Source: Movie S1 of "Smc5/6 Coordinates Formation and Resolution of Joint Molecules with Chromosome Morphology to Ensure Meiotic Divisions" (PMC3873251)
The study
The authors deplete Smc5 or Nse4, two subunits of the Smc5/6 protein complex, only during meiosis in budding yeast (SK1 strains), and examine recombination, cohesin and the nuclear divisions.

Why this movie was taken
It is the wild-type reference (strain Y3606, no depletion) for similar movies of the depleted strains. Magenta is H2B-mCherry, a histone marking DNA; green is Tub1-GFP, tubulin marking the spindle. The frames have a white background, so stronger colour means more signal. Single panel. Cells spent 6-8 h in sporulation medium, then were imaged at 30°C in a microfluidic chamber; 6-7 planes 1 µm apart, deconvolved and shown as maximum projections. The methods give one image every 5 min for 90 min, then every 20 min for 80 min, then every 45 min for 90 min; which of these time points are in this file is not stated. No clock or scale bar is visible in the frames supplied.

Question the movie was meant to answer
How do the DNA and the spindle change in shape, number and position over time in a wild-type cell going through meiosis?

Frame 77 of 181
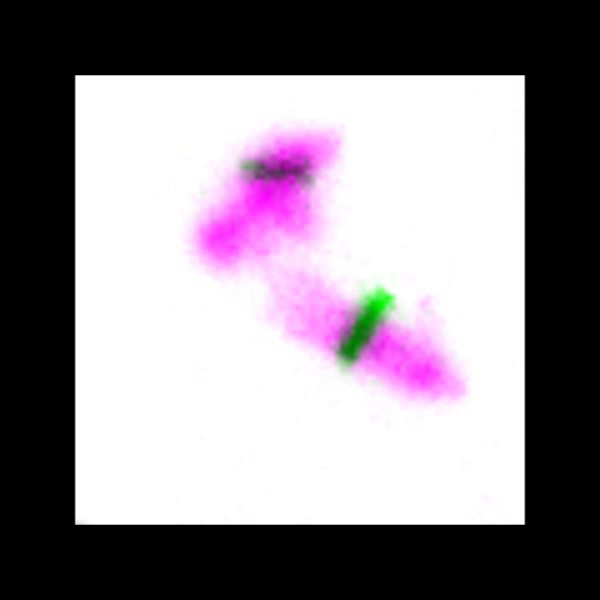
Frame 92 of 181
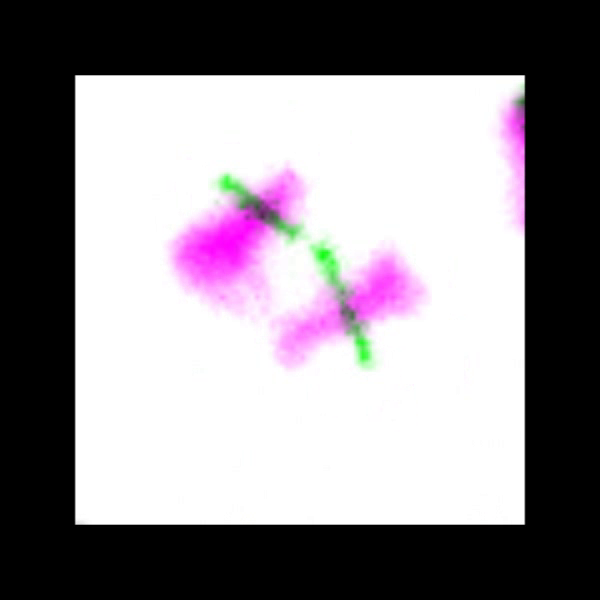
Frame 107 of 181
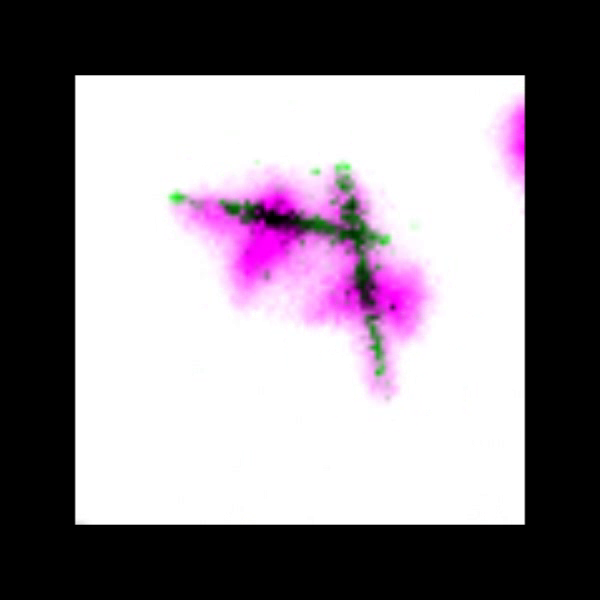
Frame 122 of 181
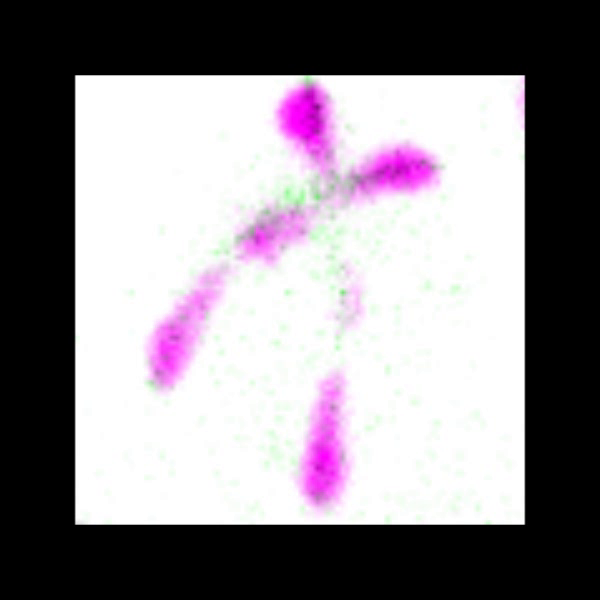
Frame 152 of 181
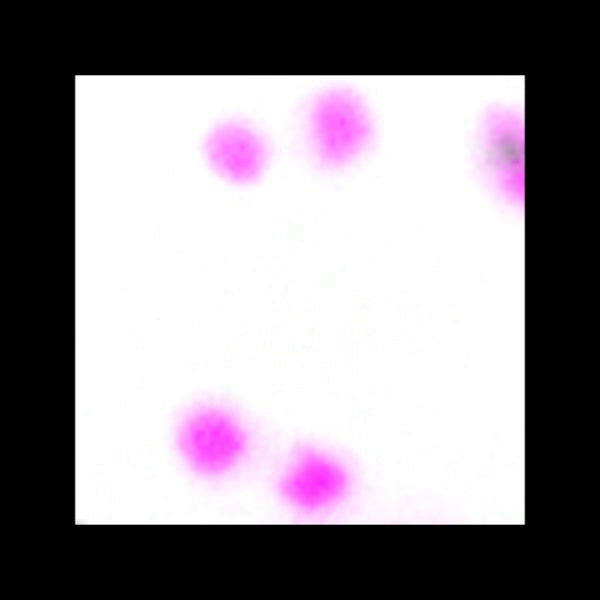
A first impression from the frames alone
Inner and outer poles of the two meiosis II spindles may have different fates: the inner-pole nuclei group at one cell end and compact first. Seen: in frame 92 the two spindles lie almost end to end with two poles nearly touching. In frame 107 these inner ends have slid past each other, so the spindles cross close to one end of each. In frame 122 the crossing is still much nearer one cell end: two nuclei there have short tails, while the two at the far end have long tails. In frame 139 the nuclei at the near end are compact, while both at the far end still have inward tails and show denser H2B-mCherry. Inference: if pole identity carries over between exposures, each end holds one product of each spindle, so tail retraction follows the cell end (inner or outer pole) and not the spindle. Two nuclei at one end could share a longer path to retract over, a local cytoplasmic signal, or poles of the same age. Known: in yeast, interdigitating meiosis II spindles can place non-sister products side by side. The grouping itself is therefore plausible, and the shared timing is the unexplained part.

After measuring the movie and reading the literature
Two meiosis II spindles cross in one yeast cell
In the one wild-type yeast cell filmed, the two second-division spindles appear to cross so that each cell end probably receives one nucleus from each, but the claim that one end tidies up its DNA first rests on a single image in which one nucleus has a clear tail and its neighbour a faint spike.

The claim that one cell end compacts its nuclei first cannot be tested here: there is one wild-type cell, no marker of sister or pole age, and one telling image.

In budding yeast the two meiosis II spindles share one cytoplasm and can overlap, so each cell end may receive one nucleus from each. That geometry is visible in 1 of 1 wild-type cell. The movie has 12 exposures, each repeated about 15 times. Inner poles are 22 px apart at frame 92, the spindles cross at 107, and at 122 hand-traced arcs cross about 30% from their upper ends; straight chords place the crossing more centrally. That both inner poles reach the upper end is inferred from least rotation across gaps of about 5 min.

The tails are weaker evidence. At 122, near-end tails are shorter by relative threshold (53 and 53 against 73 and 71 px), but not by an absolute one (87 and 103 against 91 and 85). A chromatin mass at the midpoint of spindle A belongs clearly to no nucleus. At 137 the near nuclei are round, with 1% of peak signal 45 px inward, and the far nuclei have 16% and 33%. Only the right one is a secure tail: the left reads no higher inward than outward, where a neighbour probably adds signal. One exposure later a near nucleus has the highest inward value, 17% against 13% and 11%, so the measure also follows nuclear size. Dimness alone would not hide equal near-end tails, but levels were adjusted by hand, far pixels are partly saturated and depth is projected away.

Denser H2B at the far end is not evidence of delay. The far/near ratio is 1.62 then, 1.76 and 1.81 when all nuclei are round, and about 0.75 before.

None of the four other movies opened gives a second wild-type test. One smc5 cell (Movie S3) shows tailed nuclei at one end and blunt ones at the other, but its chromosomes are abnormal, its poles cannot be classed, and its brightness pattern is opposite.

The source paper displays this cell, crossing and tails included, in Fig 2E, and overlapping wild-type spindles in Fig S8B. The passages I read do not discuss the order of retraction. Nonsister dyads are a recognised class, and material left between nuclei in anaphase II has been filmed.

My reading: ordinary crossing, plus small timing scatter caught once through altered display (0.7). Display alone gets 0.15. A rule by cell end gets 0.08 and has no tested cause. Many wild-type cells, unsaturated and in 3D, would settle it.

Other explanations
Tests needed and not possible here: repeat wild-type cells, a sister or pole-age marker, raw 3D intensities, faster sampling.
1. Display, depth or focus creates the whole difference, 0.15. For: levels adjusted by hand (Methods); background clipped (noise 0.2 levels); saturation; the brightness ratio flips from about 0.75 to 1.62 between exposures. Against: scaled to near-end brightness the far tails would still leave about 33-67 levels, yet 1 is seen; only a large or uneven offset would hide that.
2. Cell end (or inner/outer position) sets retraction time, 0.08. For: near nuclei lack tails at 137; relative-threshold tails at 122 are shorter at the near end; partial likeness in S3. Against: 1 image of 1 cell; no difference at absolute threshold at 122; left spike not secure; a near nucleus reads highest at 152.
3. Pole age, 0.03. For: spindle-pole selection in sporulation is a known subject (title cited in PMC10621906). Against: no age marker; inner/outer is not age.
4. Identity only, 0.15-0.2, separate from the timing question: poles swap ends, or the spindles touch and bend apart instead of crossing. For: gaps between exposures and a 2D projection. Against: straight continuation of both tubulin tracks. A bend-apart pairing would still put one product of each spindle at each end.

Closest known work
Nearest opened: PMC3873251 (source). Same: this very cell, with crossing and tails displayed in Fig 2E, and overlapping anaphase II spindles in Fig S8B. Left as new: only the untested idea that retraction follows cell end.
PMC10890087 (opened passages): review; nonsister dyads are a recognised genetic class made by spore number control. Same: products of the two different spindles can be grouped. Differs: packaging, not position or tail timing.
PMC6711709 (opened passages): live histone-marked anaphase II, five-way nuclear division, nucleolar material and, mainly in aged cells, some histone left outside the four nuclei. Differs: no comparison of cell ends in the passages read.
PMC10621906 (opened passages): rDNA segregates late in meiosis. Differs: no comparison of cell ends in the passages read.
PMC4777129 (opened, no match). PMC5499195 (Renicke 2017): not in the open collection, not read. Other hits seen as titles and openings only. That overlapping meiosis II spindles place non-sister products together is the first reader's and my background knowledge; I opened no paper that states it for position.

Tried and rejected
Frames as time points: rejected, 12 exposures only. H2B density as a sign of delay: rejected, ratio 1.76-1.81 persists when all are round and was about 0.75 before. Brightness scaling alone as the cause: rejected by the scaled-tail estimate; offset and depth stay open. Fixed 45-px inward signal as a pure tail measure: not accepted, it also rises with nuclear size (17% in a near nucleus at 152). Solidity/eccentricity of the far nuclei at 137-151: unusable at low thresholds because they touch. Repetition in S2, S4, S5: not testable.

